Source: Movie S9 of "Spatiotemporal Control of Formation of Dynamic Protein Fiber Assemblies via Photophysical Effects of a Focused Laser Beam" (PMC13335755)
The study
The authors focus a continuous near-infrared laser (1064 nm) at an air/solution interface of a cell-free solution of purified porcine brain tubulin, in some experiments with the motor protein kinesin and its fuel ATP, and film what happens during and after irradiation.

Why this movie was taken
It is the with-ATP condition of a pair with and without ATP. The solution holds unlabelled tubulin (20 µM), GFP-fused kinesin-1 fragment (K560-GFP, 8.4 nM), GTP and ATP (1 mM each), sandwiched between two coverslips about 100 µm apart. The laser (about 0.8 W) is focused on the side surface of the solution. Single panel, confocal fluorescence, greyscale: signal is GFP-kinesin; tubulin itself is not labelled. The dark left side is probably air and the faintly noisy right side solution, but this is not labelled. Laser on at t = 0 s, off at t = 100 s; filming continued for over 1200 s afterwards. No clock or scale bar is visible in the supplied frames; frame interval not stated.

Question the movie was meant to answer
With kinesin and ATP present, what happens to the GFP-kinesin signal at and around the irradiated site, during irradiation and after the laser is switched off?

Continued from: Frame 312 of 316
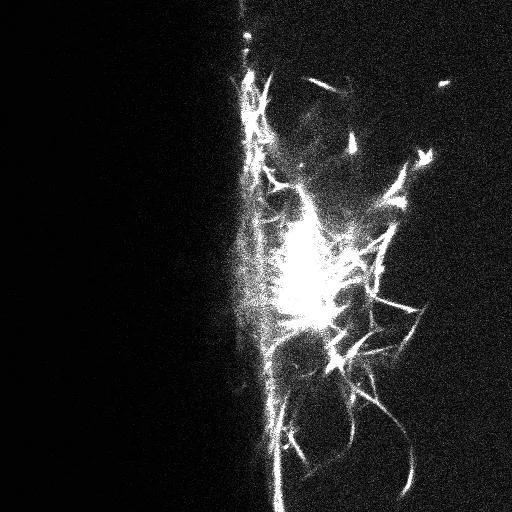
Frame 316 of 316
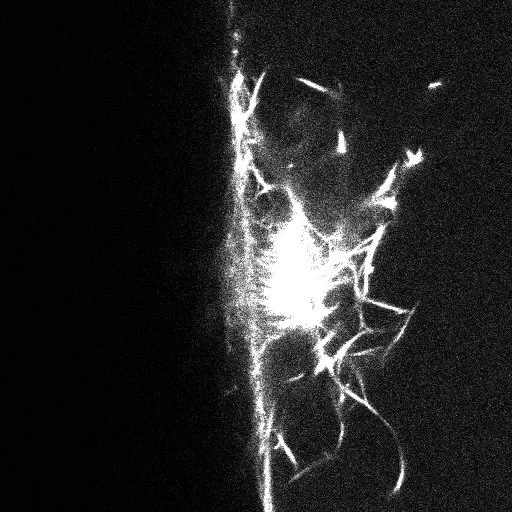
The GFP-kinesin network ends the movie as an anchored, branched scaffold around a saturated core, probably about 1,200 s or more after the laser went off if frames are evenly spaced. Edge, core and most bundles shift toward the air together, so that motion is not transport. The uppermost detached bundle and far speck do not advance toward the edge beyond this shift, so their slow drift is not continuous.

Only finer strands differ. A curved strand sharpens gradually along the core's upper liquid-side shoulder, the long arc's lower reach brightens, and a faint loop below the core gives way to a short rod. Local bundling or sliding could do this, but so could slight focal drift. The arrangement that appeared by frame 305 otherwise persists.

Overall, motors neither disperse nor contract into one mass; they probably remain through rebinding to dense microtubule bundles. A companion recording, probably the no-ATP partner, ends instead with a compact dome of fine filaments, so ATP-driven motor activity probably shaped this sparse, thickly bundled network, although individual steps were never seen.

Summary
Tubulin carrying GTP can assemble into microtubules, and K560-GFP walks on them using ATP, so the motor can report otherwise invisible filaments. Times are rough, counted from the first patch at about 4.1–4.4 s per frame. GFP-kinesin is even in frames 1–2, concentrates at the liquid's edge at frame 3, and the deposit grows through frame 13 (~45 s), probably fed by laser-driven flow. Filaments are clear by frame 19 (~70 s), probably bundled microtubules, though a focus change may have revealed them. After the estimated switch-off near frame 25, bundles spread outward by frame 54 (~220 s), then merged into thicker, linked strands by frame 110 (~450 s). The core's apparent loss by frame 148 and return by frame 152 (~650 s) were probably largely depth changes. Outer bundles kept moving and relinking until frame 316 (~1,300 s or more), ever more slowly, around a saturated, fringed core. Local zippering and sliding fit, but growth, flow and focal drift also contribute or compete.

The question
GFP-kinesin gathers at the irradiated edge early (frames 3–13) and decorates filaments by frame 19, probably still during irradiation. After switch-off it neither disperses nor contracts into one mass: it stays in a bright core and on long bundles that rearrange locally (frames 54–110 and 190–316). A companion recording, Movie S8, is probably the no-ATP partner, though its label is not shown. There GFP-kinesin also gathers and marks filaments, but they stay in a compact dome of fine strands to the end. Gathering and filament formation therefore probably do not need ATP, whereas opening, thick bundling and prolonged remodelling probably do. One recording of each is thin evidence. The movie does not establish whether the network gained or lost motor, because the core is saturated and the focal plane shifts. Nor does it show individual steps or microtubule identity. Laser-off is inferred, not visible.

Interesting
1. The late core bears a radial fringe, with fine spokes facing the edge (frames 230, 316). It could be aster-like, with microtubules growing from a tubulin-rich centre or sorted by clustered motors. The shape is clear, the mechanism uncertain. Labelled tubulin, polarity marking and z-stacks would test it.

2. Remodelling slows: after removing drift, the pattern's similarity across 20 frames rises from about 0.3 (frames 30–90) to 0.8 (after 250), while bundles stay brightly labelled. The companion settles sooner, reaching 0.8 by frames 150–200 against 0.6 here. ATP depletion, a jammed network or tethering are possible, and focus steps lower the early values. ATP regeneration, late fresh ATP and photobleaching recovery would separate these.

3. Some bundles have bright, wedge-shaped ends, and detached pieces move independently of anchored ones, in fits and starts (frames 190–232, 272–312). Motors may collect at plus ends, or filaments may splay or overlap there; gliding on glass or slow flow could move the loose pieces. Confidence is low. Polarity-marked microtubules, tracer beads and passivated glass would help.

